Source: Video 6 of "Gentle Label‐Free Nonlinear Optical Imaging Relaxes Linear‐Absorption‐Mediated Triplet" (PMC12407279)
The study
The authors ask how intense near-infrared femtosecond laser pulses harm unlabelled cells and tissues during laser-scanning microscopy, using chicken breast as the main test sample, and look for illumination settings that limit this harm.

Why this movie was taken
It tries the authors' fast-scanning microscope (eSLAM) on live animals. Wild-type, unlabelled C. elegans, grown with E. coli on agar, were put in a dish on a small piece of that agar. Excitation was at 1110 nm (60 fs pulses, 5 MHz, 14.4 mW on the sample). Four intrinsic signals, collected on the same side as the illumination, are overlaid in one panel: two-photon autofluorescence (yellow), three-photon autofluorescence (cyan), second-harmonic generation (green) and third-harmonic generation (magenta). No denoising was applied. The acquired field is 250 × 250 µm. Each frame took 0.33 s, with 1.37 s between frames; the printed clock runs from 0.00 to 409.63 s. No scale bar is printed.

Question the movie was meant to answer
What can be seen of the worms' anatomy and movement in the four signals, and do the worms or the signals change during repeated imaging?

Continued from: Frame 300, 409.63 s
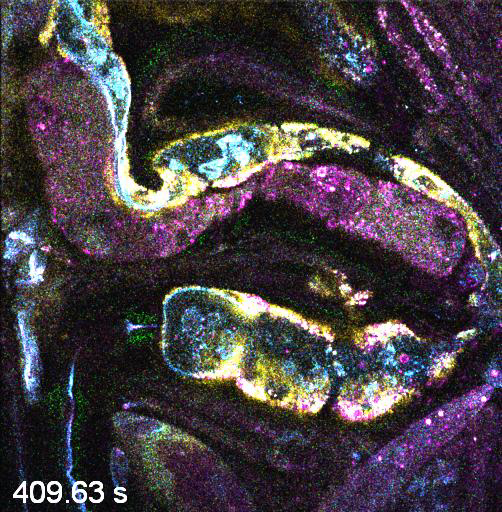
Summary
The worm is a muscular, pressurized tube that crawls by bending its body wall, while its pharynx, gut and gonad deform passively inside. From about 30 s it crawled forward around tight bends, slowing from 100 s and almost stopping by 112 s, and its gonad, gut and luminal clumps travelled with the body. During the pause its front kept bending and its tail limb shuttled, with one brief forward lurch at about 188–195 s. At about 212 s it suddenly reversed. The tail limb first buckled and later carried the motion tailward. The gut front had nearly stopped by about 249 s, but the rear limb drifted tailward until about 300 s as the loop unbent. The head explored, and between 318 and about 375 s the worm crawled forward again before slowing to a creep. Alternating dorsal and ventral contraction probably powered these movements, but the muscles themselves were not resolved. The crowded gut flattened beside the gonad and folded behind it, yet kept its contents enclosed.

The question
The movie answers this partly. Anatomy and crawling are clear. Two-photon autofluorescence marks the granule-rich intestine, and three-photon marks its lumen, lining and cuticle-like pharyngeal lines. Second-harmonic signal flanks the pharynx, and third-harmonic signal fills the probable gonad (0.00, 245.23 and 409.63 s). Forward movement, reversal and renewed crawling appear across 30–112, 212–249 and 318–375 s, so the slowing by 117.82 s was not permanent paralysis. I saw no spreading lesion, spilled gut contents or sustained autofluorescence rise, and no wave of gut brightening like the blue burst of dying worms (PMC3735983). Display saturation, changing focus and tissue leaving the field could hide subtle damage, and without an unexposed worm I cannot tell spontaneous behaviour from laser responses. Pumping was too fast to resolve.

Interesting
1. A cleft in the front gut wall opens and closes as the body bends, moves with its tissue, and is a seam on both sides at 409.63 s. It is probably a border between intestinal cell rings that acts as a hinge (moderate to high confidence). Membrane and junction reporters would test this, with a tear predicted to leak a fed dye.

2. The rear gut stays packed, with no visible expulsion, whenever its tip is in view between about 59 and 222 s and again from about 357 s, although well-fed worms usually defecate every 50–60 s (PMC4657007). During the lurch at 188–195 s the rear tip and the fold ahead of it move together by about 30 µm, so the tail gut does not visibly shorten. Stress, confinement or light may suppress the rhythm, but brief events could be missed (low confidence). Intestinal calcium imaging with faster sampling, with and without laser exposure, would test this.

3. Between about 78 and 85 s the gonad's rear end advances roughly 55–60 µm, but a luminal constriction and a clump in the gut beside it only 33–41 µm, while gut behind the gonad moves about 65 µm. The organs probably slide past each other and the gut packs up behind the gonad, which may limit strain; between 348 and 357 s the difference is smaller (low to moderate confidence, since bending and luminal flow can also shift them). Tracking labelled gut and gonad nuclei in three dimensions would test this.

